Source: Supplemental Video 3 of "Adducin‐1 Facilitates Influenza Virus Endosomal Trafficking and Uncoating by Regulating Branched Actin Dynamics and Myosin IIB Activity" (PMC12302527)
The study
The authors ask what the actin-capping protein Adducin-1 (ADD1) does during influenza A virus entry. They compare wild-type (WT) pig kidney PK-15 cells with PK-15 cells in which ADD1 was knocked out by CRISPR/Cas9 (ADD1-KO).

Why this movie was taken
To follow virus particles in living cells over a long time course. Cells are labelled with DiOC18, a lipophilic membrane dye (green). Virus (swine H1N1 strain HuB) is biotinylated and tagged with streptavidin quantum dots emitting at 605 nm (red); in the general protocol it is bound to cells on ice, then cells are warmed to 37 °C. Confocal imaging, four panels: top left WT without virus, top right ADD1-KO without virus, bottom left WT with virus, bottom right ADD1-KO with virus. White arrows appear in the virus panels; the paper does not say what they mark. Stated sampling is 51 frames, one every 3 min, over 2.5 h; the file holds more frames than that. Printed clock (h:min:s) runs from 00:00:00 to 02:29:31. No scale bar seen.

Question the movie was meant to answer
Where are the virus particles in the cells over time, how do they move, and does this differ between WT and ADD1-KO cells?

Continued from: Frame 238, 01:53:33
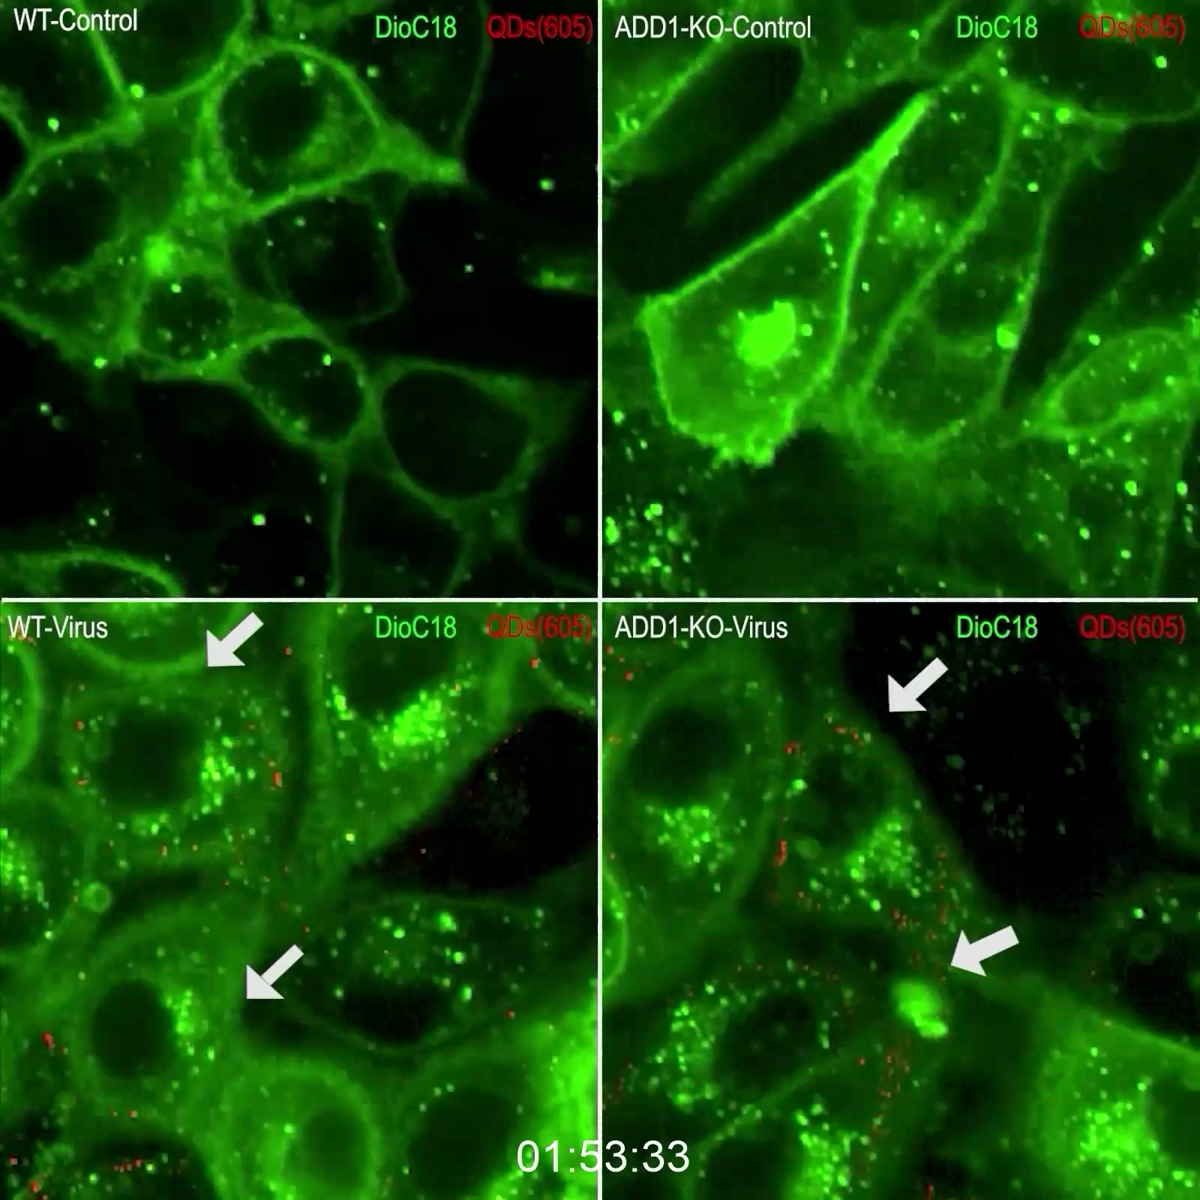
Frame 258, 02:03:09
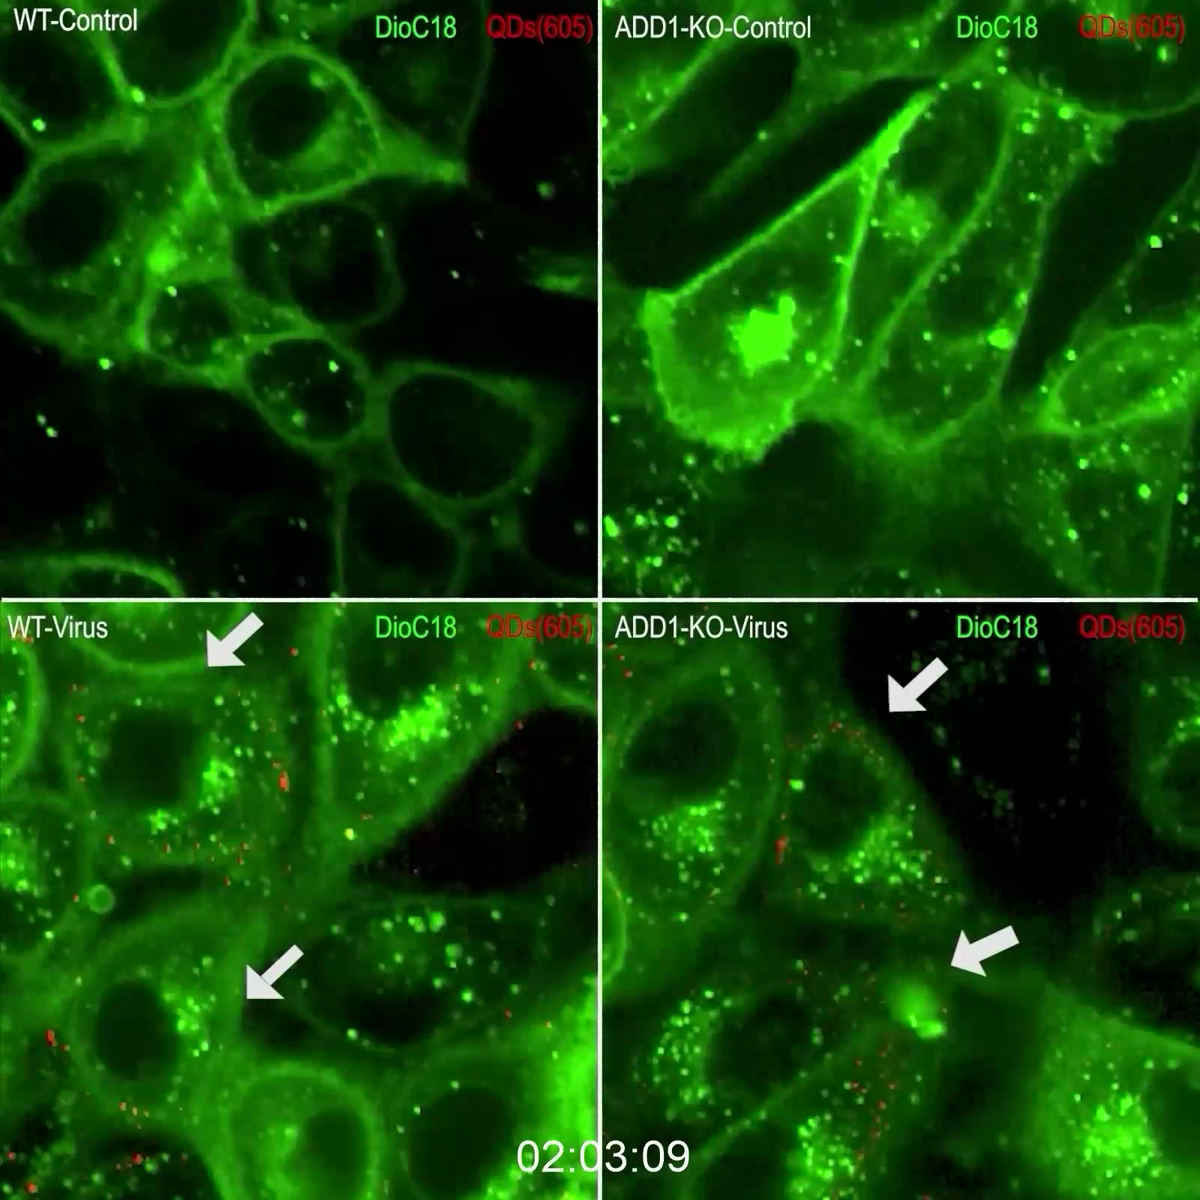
Virions still hold at the cell periphery past two hours, with no net delivery to the nucleus in either genotype. In the WT central cell, the QD spot stays outside the DiOC18 vesicles with a short tail, and more puncta show below the nucleus as the cleft beside it fills. That pairing recalls 73 min and again suggests a lower section revealing virions near the cell base. The overlapping spot at the gap-side cell's edge persists, so that virion is probably retained in or on labelled membrane.

In the virus-rich knockout cell, vesicles form a crescent below a clearer nucleus while the outer streak stays put. Puncta toward the dark gap and lower edge thin out, more likely through refocusing than synchronous uptake.

The uninfected knockout cell's membrane body turns angular by about 118 min and gains a knob by 123 min. Its jagged lower edge smooths, and a neighbour's dark nuclear area returns; brief ruffling remains possible, but this reversal strengthens the section-shift explanation.

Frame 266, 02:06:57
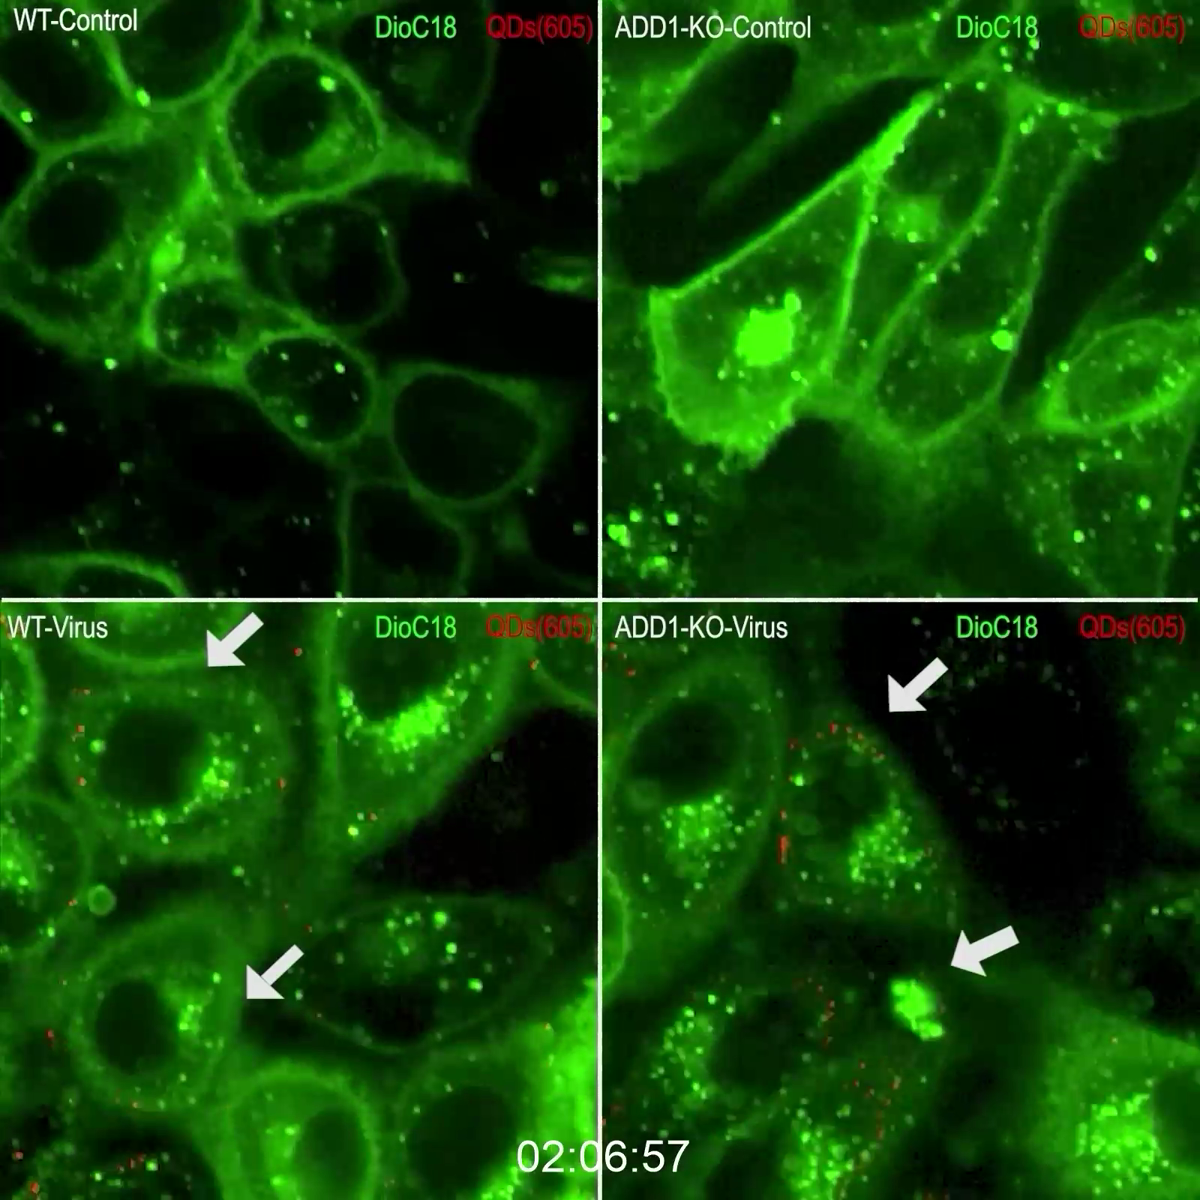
Virions remain at the cell periphery in both genotypes, and the apparent WT losses again look like a change of height rather than uptake. Within the first half minute the WT central cell's QD spot shrinks and most puncta below its nucleus disappear. By 127 min only a small speck is left, still outside the DiOC18 vesicles, while the cell looks rounder and its cleft darker. This repeats the pattern at 66 min, so a section rising above virions near the cell base fits better than synchronous entry. At the gap-side cell's edge, the DiOC18 spot stays as bright as before and its QD overlap is only moderately weaker, so that virion is probably still there.

In the virus-rich knockout cell, the outer streak holds and an arc of QD puncta stands out along the upper margin as vesicles regroup into a patch. The bright DiOC18 mass beside a neighbour looks sharper and more finely lobed by 127 min without moving, which a refocus explains; no QD signal clearly joins it.

The uninfected knockout cell's membrane body rounds up again, keeping its knob.

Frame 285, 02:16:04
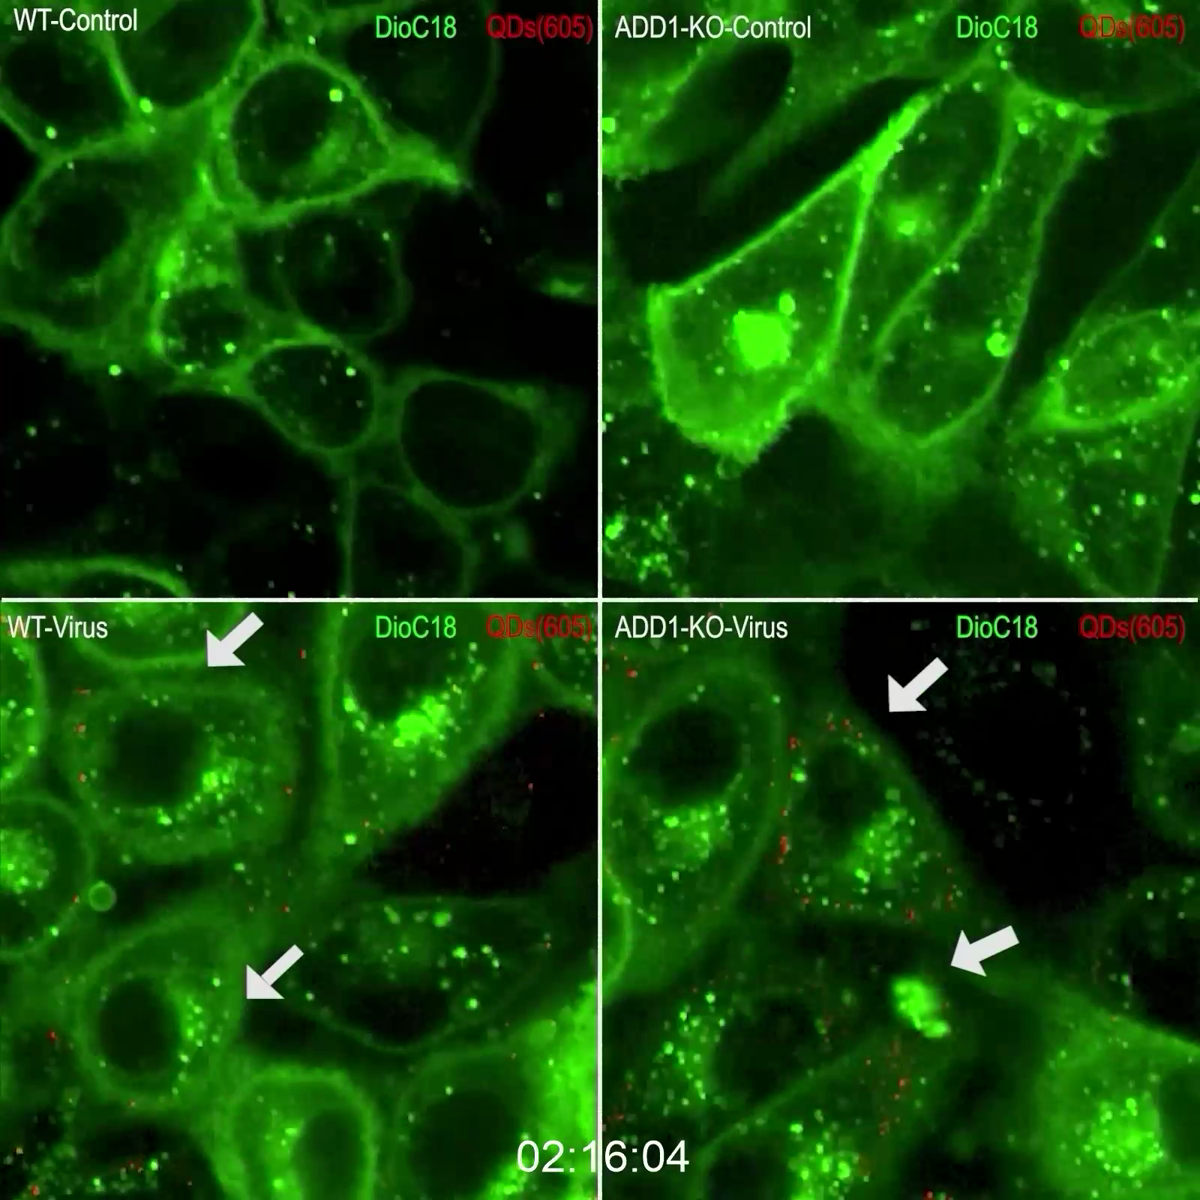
Virions remain at the cell periphery in both genotypes, and in the knockout they now trace more of one cell's outline. The outer QD streak of the virus-rich knockout cell breaks into a thinner line of puncta by 136 min, while the upper arc persists and more puncta show along its lower margin, outside the perinuclear vesicle patch. The streak was thus probably a row of separate particles, as in WT. Cortical or surface-held virions would give this pattern, but a neighbour's edge also comes into view from about 133 min, so a section shift probably reveals some of them.

In WT, the central cell's speck keeps its place, with a few puncta below, and no virions gather at the nucleus. At the gap-side cell's edge, the QD part of the overlapping spot weakens by 136 min while its DiOC18 stays bright. The virion may be separating from that vesicle, or its QDs may be dimming.

The uninfected knockout cell's membrane body is ringed by small satellites from about 131 min, then is smoother by 136 min with its knob more distinct. A neighbour's bright vesicle now looks ring-like, and a WT cell's compact spot loosens, so host membranes keep remodelling without virus.

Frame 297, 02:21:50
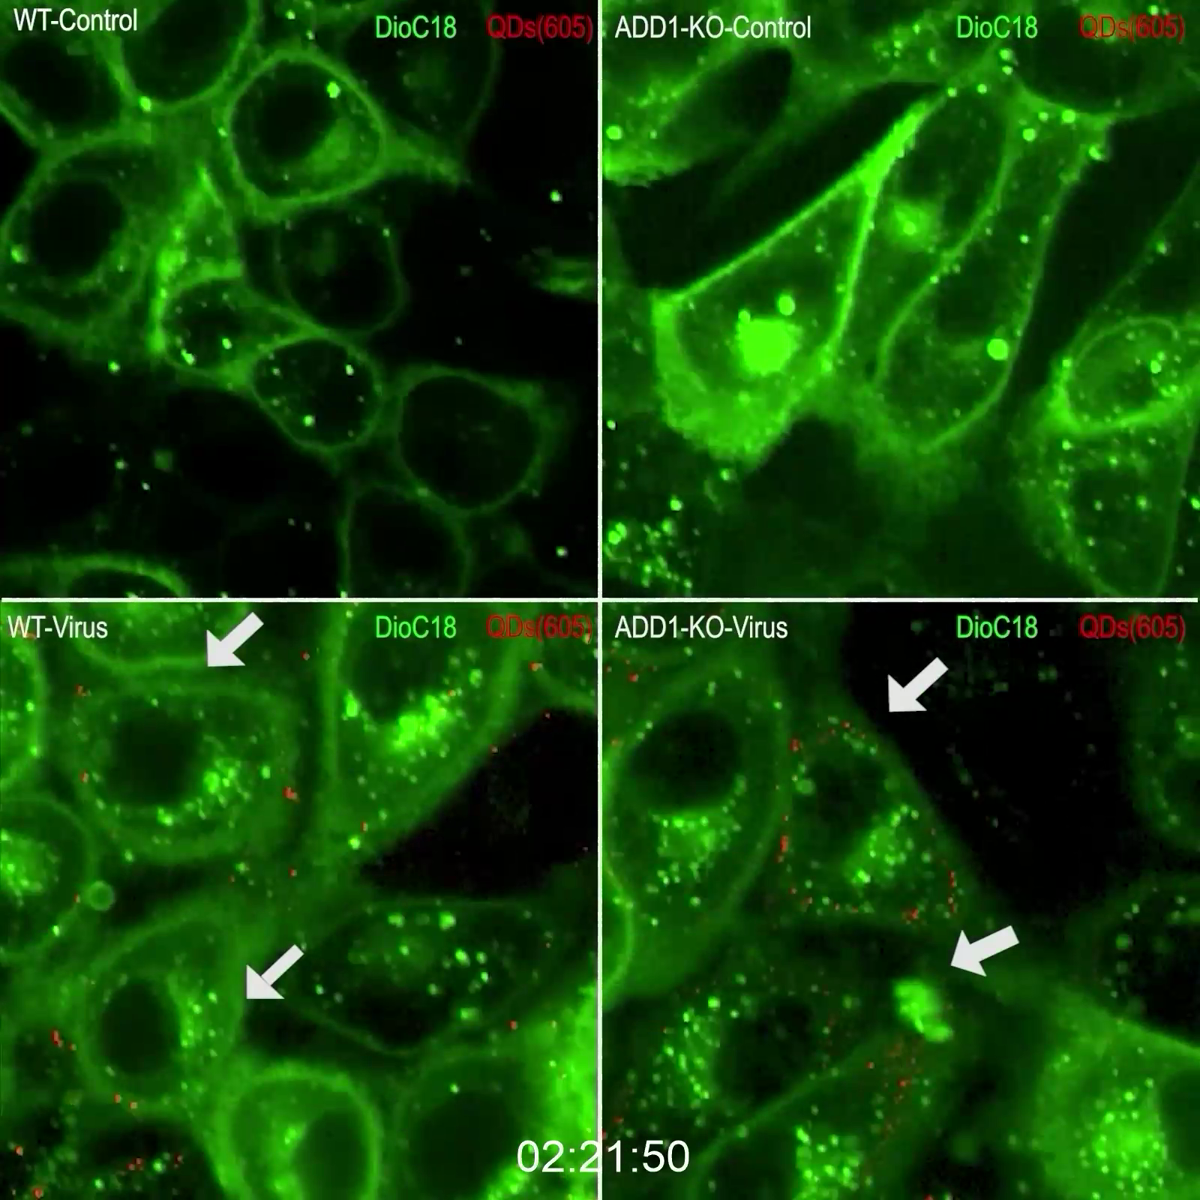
Virions are still held at the cell periphery in both genotypes, and neither shows a shift toward the nucleus. In the WT central cell, the QD speck becomes a brighter adjoining pair, still outside the DiOC18 vesicles, and more puncta show along the margins of cells lower in the field. Its earlier shrinkage at 127 min was thus probably not loss of those virions.

In the virus-rich knockout cell, the outer streak shortens and the upper arc weakens, while a line of QD puncta reappears along the margin beside the dark gap, as at 96 min. Cortex-held virions coming in and out of the section explain this better than transport across the cell within minutes.

By about 140 min, the uninfected knockout cell's knob looks detached from its membrane body, a second small one appears beside it, and a neighbour's ring-like vesicle becomes a solid spot. The lower cell edge blurs and broadens in the same step, so a section shift probably contributes; budding is possible but unproven.

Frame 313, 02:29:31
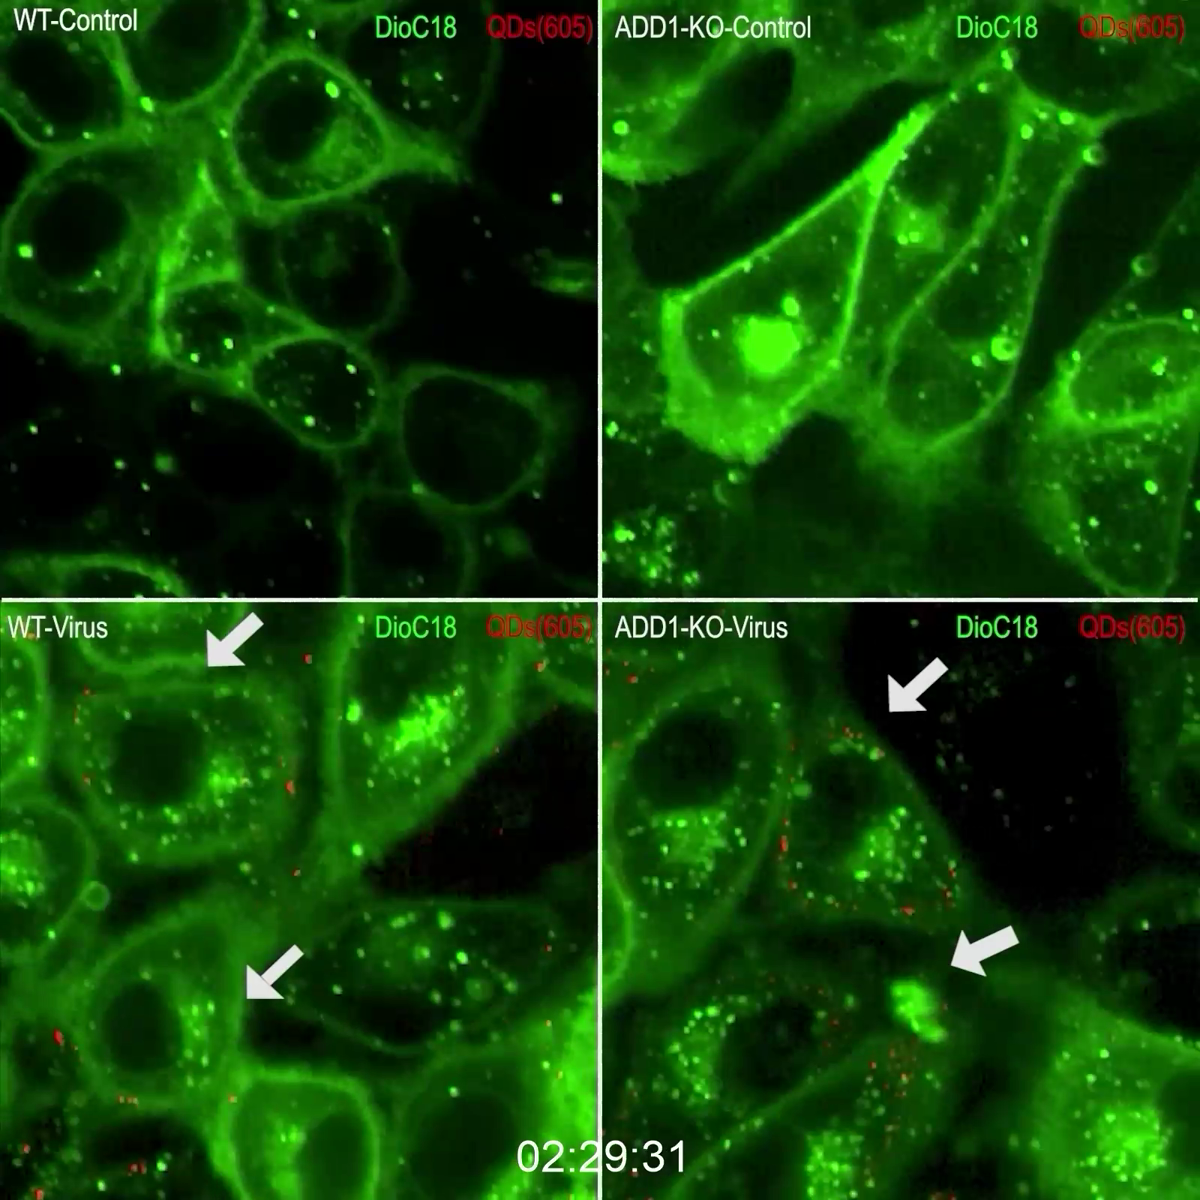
Virions end the movie still at the cell periphery in both genotypes, with no net delivery to the nucleus in 2.5 h. In the WT central cell, the adjoining QD pair narrows to one upright spot outside the DiOC18 vesicles, and fewer puncta show below the nucleus. About 12 QD spots are resolved in the WT field, against about 48 at the start; the knockout field has about 19, against 22. In the virus-rich knockout cell, the outer streak and a few puncta near the dark gap persist while the vesicle patch loosens. Slow uptake, cortical retention or QD-tagged envelope remnants in stalled endosomes could all explain this. The WT decline could mean transport or loss, but the rounder WT cells with dark clefts look as they did at 66 min, when the section had risen. Neither genome release nor an ADD1 effect can be read from so few cells, and particles that moved quickly between samples would be missed.

At the WT gap-side cell's edge, the long-lived vesicle loses its QD overlap by about 143 min while its DiOC18 stays bright. The virion or its envelope has left that vesicle, or its QDs have gone dark; a focus shift alone would have dimmed both.

In the uninfected knockout cell, the second small knob is gone by about 146 min and the remaining one lies close to the membrane body, which weakens budding as an explanation.

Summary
In influenza entry, known from other work, virions bind sialic acid, enter by endocytosis and travel along microtubules toward the nucleus, where acid triggers fusion. ADD1 caps actin filaments and recruits spectrin to them (PMC6879651), so its loss could alter uptake or cortical passage. At 0 min, WT virions were scattered, with a string beside the central nucleus; several knockout virions lay among one cell's perinuclear vesicles. WT virions looked clumped by 17–25 min, and from 32 min knockout virions lay mainly outside their vesicle ring. By 79 min both genotypes showed peripheral QD streaks, which later appeared as short rows or spots. The WT group ended about a third farther from its nuclear centre than at 25 min, while DiOC18 vesicles gathered on one side of the nucleus in both genotypes. Resolved QD spots fell from about 50 to 12 in WT but stayed near 20 in the knockout. WT dips at 66 and 127 min coincided with apparent focus shifts, and the first largely reversed. Probably many virions were retained in the cortex, at the surface or in slow endosomes; QDs cannot report genome release.

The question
Partly. The movie locates virions mainly at or near cell margins, often outside the brightest vesicles (79, 114 and 149 min), with some among perinuclear vesicles early in the knockout (0 min). Most are nearly stationary: after 41 min, about 60% of QD spots in either genotype have a spot in the same place one sample (about 3 min) later, against about 1% by chance. After about 32 min this holds for roughly 10% in WT and 21% in the knockout. Faster motion is not shown, because fields renew only every 3 min.

The authors' caption reads this dataset as virions held beneath the membrane, with transport to the nucleus inhibited, in the knockout. Longer persistence and steady numbers in the knockout fit that. However, the followed WT cell shows no build-up at its nucleus, and WT loss and turnover are mixed with focus change and cell movement. One field per genotype and unequal particle numbers cannot establish or exclude an ADD1 effect.

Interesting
1. QD streaks persist beside a lateral cell edge in both genotypes, and late knockout virions trace one cell's outline. Virions may be trapped at a cortical or intercellular site. Persistence is fairly sure, trapping is a guess. Removing surface virus with sialidase, or quenching external QDs, in fast z-stacks with an actin marker would test it.

2. QD spots decline about fourfold in WT but not in the knockout. WT virions may be moving on, or the WT section may have risen above them. The counts are fairly sure, the cause is uncertain. Z-stacks with a fixed focus reference, over many cells and with ADD1 re-expression, would test it.

3. One WT vesicle beside the dark gap carries QD and DiOC18 signal, apart from brief dimming, from 0 to about 127 min; the QD part then fades and is gone by 143 min while DiOC18 stays bright. The virion or envelope may have left, or its QDs gone dark. The separate loss is fairly sure, the cause is a guess. Fast imaging with Rab5, Rab7 and LAMP1 markers would test it.

4. An uninfected knockout cell carries a large DiOC18 membrane body that appears by 25 min, changes between coiled and angular forms, and stays compact from about 55 min. It could be a remodelling endosome, a membrane infolding or dye-rich debris. Its presence is sure, but a link to ADD1 loss is very uncertain. Correlative electron microscopy and counts across many cells would test it.

